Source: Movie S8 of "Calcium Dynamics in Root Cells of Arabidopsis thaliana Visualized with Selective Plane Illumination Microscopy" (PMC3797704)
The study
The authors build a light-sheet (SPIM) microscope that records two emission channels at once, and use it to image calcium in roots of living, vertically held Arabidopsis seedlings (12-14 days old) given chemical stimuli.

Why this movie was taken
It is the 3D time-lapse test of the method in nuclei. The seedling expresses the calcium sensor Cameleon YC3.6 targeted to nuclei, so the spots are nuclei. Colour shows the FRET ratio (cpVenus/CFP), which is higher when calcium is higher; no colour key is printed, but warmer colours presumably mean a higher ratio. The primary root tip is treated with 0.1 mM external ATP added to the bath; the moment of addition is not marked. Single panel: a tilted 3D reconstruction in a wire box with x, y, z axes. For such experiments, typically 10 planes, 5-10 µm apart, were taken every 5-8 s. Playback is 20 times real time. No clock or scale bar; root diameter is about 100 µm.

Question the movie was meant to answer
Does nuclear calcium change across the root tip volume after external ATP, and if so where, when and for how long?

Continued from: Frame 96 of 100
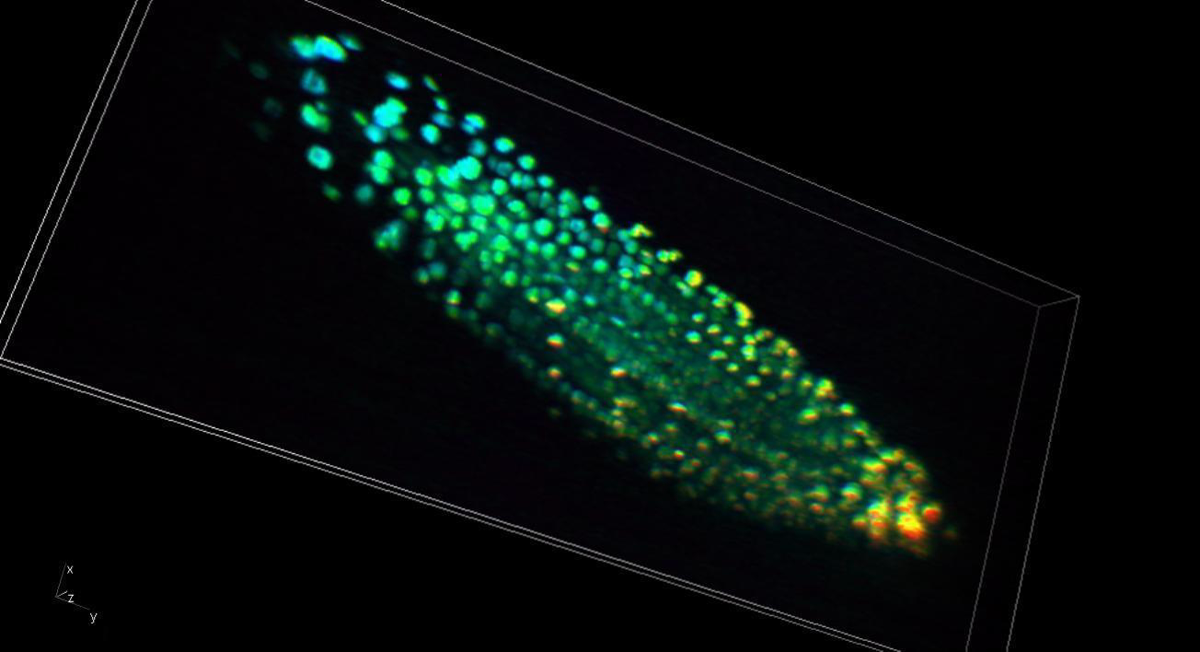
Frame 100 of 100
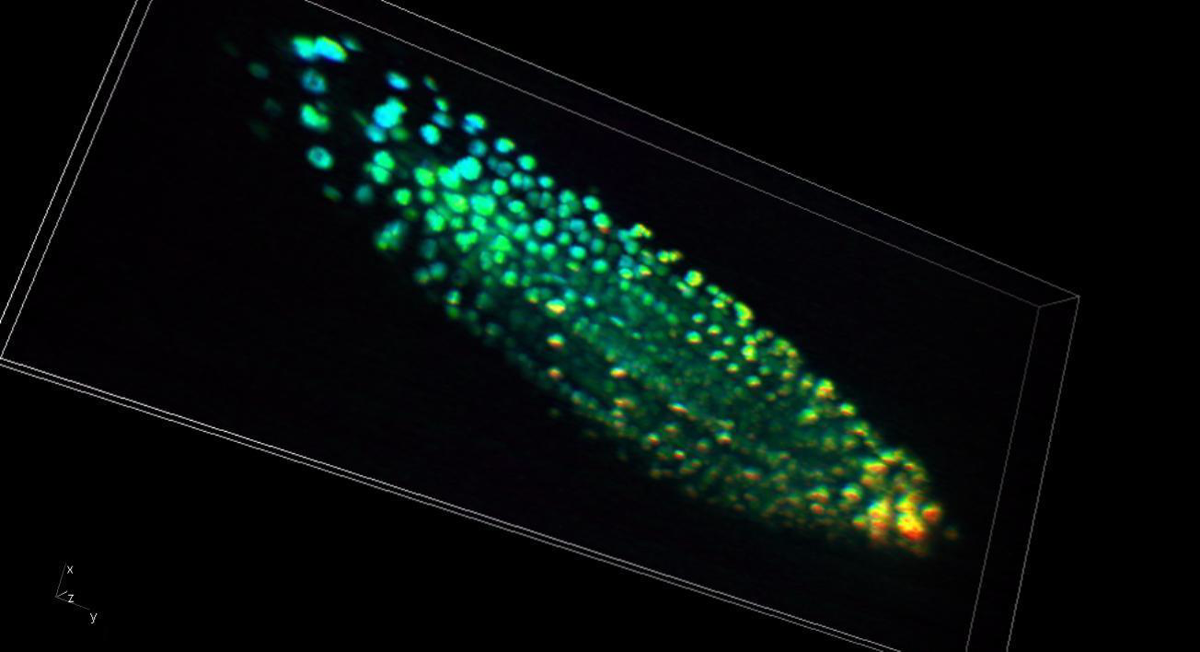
The root tip holds its nuclear calcium nearly steady over these last 10-16 s, two volumes at 5-8 s each, so removal and entry are now almost matched. Shootward outer nuclei stay low, deep shootward nuclei remain at their starting ratio and the cap apex stays high. One cell breaks the calm: the outer meristem nucleus that spiked in the last interval turns partly high again for a single volume, then falls, while its neighbours stay unchanged. Recurrence at the same nucleus makes noise or passing debris less likely and a repeated, cell-autonomous spike more likely.

Recovery is complete, as far as the ratio shows, in the shootward root and core, but not quite in the cap. Many nuclei of the cap and just behind it still read somewhat above their start, perhaps from a small lingering influx, although unequal bleaching of CFP and cpVenus could also shift a baseline.

No second coordinated wave appears before the movie ends. The ATP response is therefore best read as one transient whose timing depends on depth and distance from the tip, but whether the cells could respond again remains untested.

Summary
Nuclear Cameleon reports calcium in each cell of the root tip. From other work, external ATP acts largely through the receptor DORN1 and channels such as CNGC2 that admit calcium (PMC6943698, PMC9211375); pumps and exchangers then restore rest. The movie repeats each volume two or three times, giving 46 volumes in 100 frames. Times assume 5-8 s per volume, so the whole movie spans about 4-6 min.

The root was stable through frame 16 (about 35-55 s). Between frames 18 and 20 (40-70 s), outer nuclei rose within 10-16 s, those of the meristem near the cap about one volume before most shootward ones, and the rise spread inward. By frame 25 (55-90 s), only a narrow core stayed low. By frame 31 (70-110 s), the most shootward surface nuclei were near rest while deep shootward nuclei were still high or rising; these peaked at about frames 34-36 and were falling by frame 43 (95-150 s). Recovery moved tipward and slowed. The brightest nuclei at the cap apex were an exception: they rose late but were back near their start by frame 36.

By frame 100, the shootward root and core match their starting ratios, while many cap nuclei and those just behind them still read somewhat above theirs.

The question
Yes: nuclear calcium rises transiently throughout the imaged root tip. Frames 1-16 show rest, 18-20 the onset, 25 the near-maximal outer response, 31-43 the late core response with shootward surface recovery, and 83-100 the return. Shootward surface nuclei stay above half of their rise for only about 15-30 s, deep shootward nuclei for about 45-70 s after a delay of about 15-25 s, and outer meristem nuclei near the cap for about 1.5-2.5 min.

The movie answers "whether" and "where" clearly, but "when" and "how long" only partly. ATP addition is unmarked, there is no clock, and the ratio is uncalibrated and probably reaches the top of its display range. Without a mock addition, attribution to ATP is very likely but not proven. The sensor also cannot tell whether nuclear calcium follows the cytosol or is released from the nuclear envelope.

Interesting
1. *Deep shootward nuclei peak as surface neighbours recover.* ATP could diffuse inward slowly, or cells could relay the signal. I am confident of the delay, not its cause; the paper's single-plane nuclear movie (S5) also shows outer files rising before inner files and the stele. Test with ATP of differing doses, an ectoapyrase inhibitor, or DORN1 restored only in the epidermis of a *dorn1* mutant.

2. *Recovery runs broadly shootward to tipward, although the tip side rose first.* Vacuolated cells may clear calcium faster, or their receptors may desensitise sooner. I am fairly confident of the pattern: the cytosolic seedling (S9) also recovers first shootward. S9 then shows a second, weaker rise around the meristem that has no coordinated counterpart here, which may reflect a different seedling or compartment. Uneven ATP exposure remains possible. Test with controlled perfusion and washout, in calcium pump or vacuolar exchanger mutants; the pumps ACA8 and ACA10 are known to help end root calcium signals (PMC6943698).

3. *Single nuclei turn high among recovered neighbours.* One outer meristem nucleus is high at frames 43-49 and again at 54 and 60, another at 91 and more weakly at 98, each later event lasting one volume and leaving neighbours unchanged. These are probably repeated cell-autonomous spikes, perhaps linked to cell state; confidence is fairly high that the ratio changes are real and low about their true duration. Test with faster imaging of both separate channels, which should change in opposite directions, plus a cell-cycle marker and a mock treatment.

